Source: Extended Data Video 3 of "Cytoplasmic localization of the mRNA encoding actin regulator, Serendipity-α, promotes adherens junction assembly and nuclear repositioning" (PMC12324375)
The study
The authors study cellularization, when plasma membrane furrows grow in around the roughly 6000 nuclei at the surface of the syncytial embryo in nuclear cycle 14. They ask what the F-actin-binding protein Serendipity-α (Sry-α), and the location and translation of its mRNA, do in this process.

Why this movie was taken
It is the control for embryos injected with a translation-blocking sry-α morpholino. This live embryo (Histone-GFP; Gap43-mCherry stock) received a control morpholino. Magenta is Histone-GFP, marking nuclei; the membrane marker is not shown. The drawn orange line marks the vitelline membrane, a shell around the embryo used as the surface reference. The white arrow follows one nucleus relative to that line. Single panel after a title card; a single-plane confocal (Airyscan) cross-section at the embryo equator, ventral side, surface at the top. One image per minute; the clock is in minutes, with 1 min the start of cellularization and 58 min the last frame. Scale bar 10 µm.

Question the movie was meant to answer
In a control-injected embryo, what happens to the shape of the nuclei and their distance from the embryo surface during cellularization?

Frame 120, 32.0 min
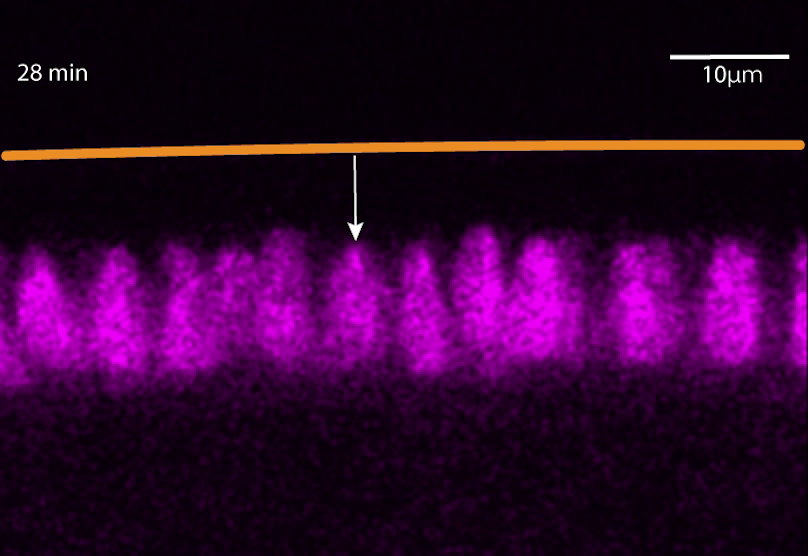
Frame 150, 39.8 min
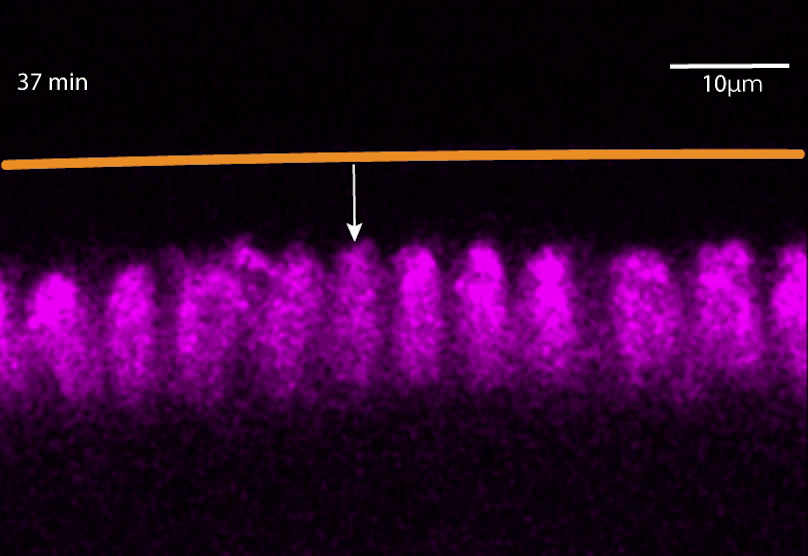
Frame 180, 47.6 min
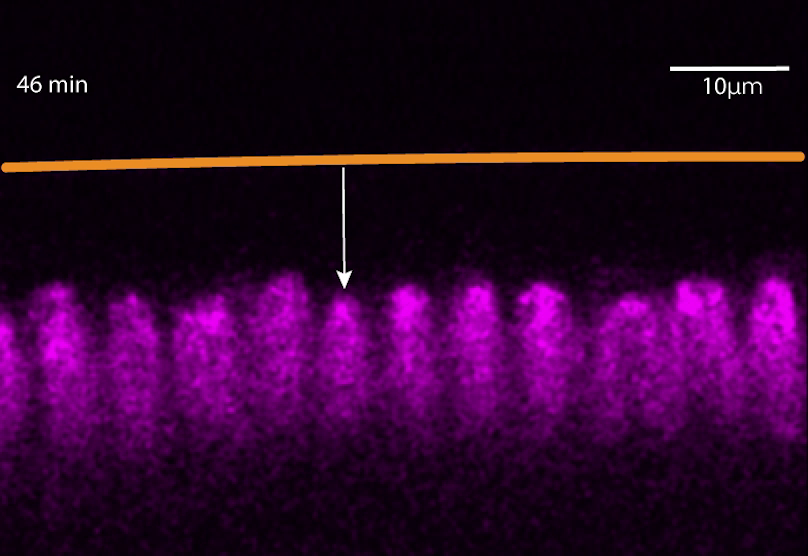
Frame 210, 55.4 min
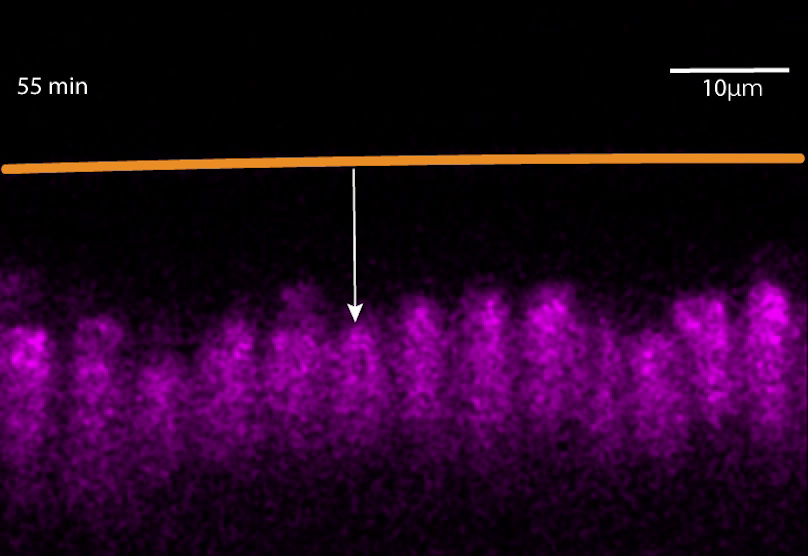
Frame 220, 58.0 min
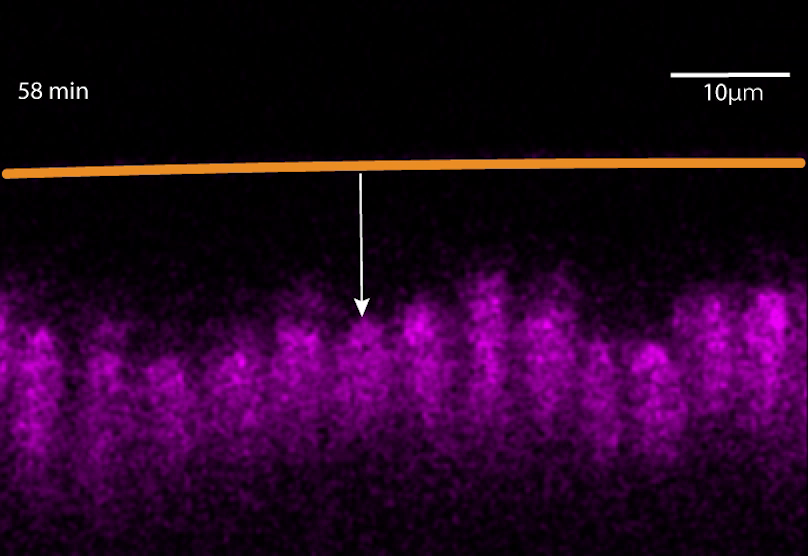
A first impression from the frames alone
Elongation, a pause, then descent of whole nuclei: two separable phases. Seen: nuclei lengthen mostly basally until about clock 31 min, tops and heights hold until about 37 min, then the row sinks by roughly 4 µm on average by 52 min with little height change. Background: perinuclear microtubules and nuclear-envelope proteins drive elongation. Inference: a different process drives the descent, such as a loosened apical tether, basally directed flow, or an F-actin and Sry-α-dependent force. The earlier notes report that sry-α morpholino nuclei lengthen but later move back toward the surface, so the second phase may be the Sry-α-sensitive one. Blurred basal ends leave open that part of the late change is the apical ends receding rather than whole nuclei moving.

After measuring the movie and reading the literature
Fly nuclei stretch, stall, then sink together
In a control fly embryo the surface nuclei lengthen for about half an hour, nearly stand still for about six minutes, then sink about 4 µm without lengthening further; the slow-then-fast sinking is already plotted in the source paper, and the stall is clear in only about four of its ten control embryos.

As a Drosophila embryo builds cell walls around its surface nuclei, the nuclei change from round to columnar and move inward. The first reader proposed two phases with a pause between. The test that would settle the cause (membrane channel, 3D tracks, acute inhibitors) cannot be run on these movies. What can be tested is timing, so I measured the top and bottom of the nuclear row below the vitelline line at each of 58 time points.

The observation holds for this embryo. Height doubles from 5.2 to 10.8 µm by 31 min, then stays near 10.3 µm. Between 37 and 52 min tops sink 4.4 µm and bottoms 4.2 µm. All ten tracked nuclei sink, on average 4.1 µm at the top and 4.0 µm at the bottom, against -0.3 µm at both ends from 30 to 37 min. The descent survives three thresholds. Tops already sink 2.9 µm by 28 min, so phase one is not lengthening alone; the pause includes a slight upward retreat; and late basal blur limits any claim of constant height.

The one other control movie repeats the plateau and joint descent, though its tops creep through the pause. In the sry-α RNAi movie early lengthening is normal but late tops sink at only 0.08 µm/min, against 0.30-0.33 in controls. The sry-α morpholino movie has no stall, and its nuclei go back toward the surface after 44 min. This fits a Sry-α-sensitive second phase. Against a clean split, neither depleted movie shows the plateau at 31 min, and the paper's morpholino mean lags early too.

In the paper's single-embryo plots the late speed-up of tops is clear in about 8 of 10 controls, but a stall near 28-37 min is clear in only 4, arguable in 2 and absent in 4. The pause may therefore be an embryo-wide shift rather than a step in the programme. Apical surface recession is unlikely to be the main cause: bottoms move too, and in fixed wild type nuclei move away from the plasma membrane itself.

The source paper plots the slow-then-fast sinking of tops and its loss without Sry-α, and its captions separate elongating from moving. It calls the motion steady, measures only tops, and leaves the force unidentified. Basal movement with elongation was reported in 2006, and a slow-to-fast furrow transition is established. What is left is the order: in two control movies, lengthening ends about 6 min before descent begins. The mechanisms offered are untested and resemble the paper's own list. Interest is modest.

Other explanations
1. Apical surface leaving the vitelline membrane, so nuclei only appear to move. Against: bottoms move as far as tops, and in fixed wild type the top-to-plasma-membrane distance grows by roughly 3.5 µm as furrows lengthen (Fig 5b, read from the fitted line). The decisive test, the membrane channel of this embryo, is not available. About 10% as main cause; partial contribution possible.
2. Continuous descent with an embryo-wide wobble at 31-37 min. For: bottoms halt or retreat at nearly the same clock time in 3 of 4 movies, with a local brightness minimum near 31 min in the same 3; by eye a flat or dipping interval near 28-37 min is clear in only 4 of 10 plotted control embryos (buffer 1, 4, 5; morpholino control 5), arguable in 2 (morpholino control 1, 3) and absent in 4; RNAi embryo 1 also dips. It may explain the stall, but not the rate change. About 50% for the stall itself.
3. Focus, bleaching or display scaling. Against: three thresholds and single-nucleus tracks agree on the descent, and the buffer control, with a steady black level, shows the same. Basal blur could still hide late lengthening. About 10%.
4. Early gastrulation movement on the ventral side. Against for the onset: it starts near 37-38 min in an orderly row. It may explain uneven tops after 50 min (inference). About 10%.
5. Coupling to the fast phase of furrow growth, reported at about 30 min in PMC4958320. Compatible with the main account; untested.

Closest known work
Nearest: PMC12324375 (source, opened). Same movie; plots slow then fast descent of tops and its Sry-α dependence. Differs: no bottoms or heights, no named pause. Left as new: only the height plateau before whole-nucleus descent, in two control movies.
PMC1794437 (Keränen 2006, opened at passages): all 22 live Histone2A-GFP embryos show a uniform 5-8 µm basal nuclear movement in stage 5, with nuclei elongating and moving inward. Differs: compares start and end, so gives no phases.
PMC12697561 (2025, opened at passages): cites microtubule baskets as necessary for nuclear elongation in cellularization, and shows microtubule-dependent dispersion during germband extension. Differs: later stage.
PMC4958320 (He 2016, opened at passages): furrow ingression changes from slow to fast at about 30 min. Differs: furrows, not nuclei.
PMC5786337 (2018, not opened, abstract opening only): a rapid second furrow ingression phase. Differs: furrows.

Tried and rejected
Frame splices or repeats: each image is held for 3-4 video frames, with no discontinuity at 31 or 38 min. Moving overlay: line and scale bar shift rigidly together. Changing black level: real in the main movie, steady in the buffer control, which gives the same descent. Threshold choice: 30, 50 and 70% tested; at 70% the buffer control's height falls slightly at 40-50 min (-0.08 µm/min), so constant height there depends on threshold. Second-moment height was unreliable at some time points because residual background inflates it (12.8 µm at 1 min), so it was not used; in the main movie it falls from 12.6 to 11.1 µm between 40 and 52 min. Morpholino late values are unreliable because nuclei scatter in depth. Literature searches found no paper separating lengthening from descent in time, but they cover only titles and abstracts of open papers.

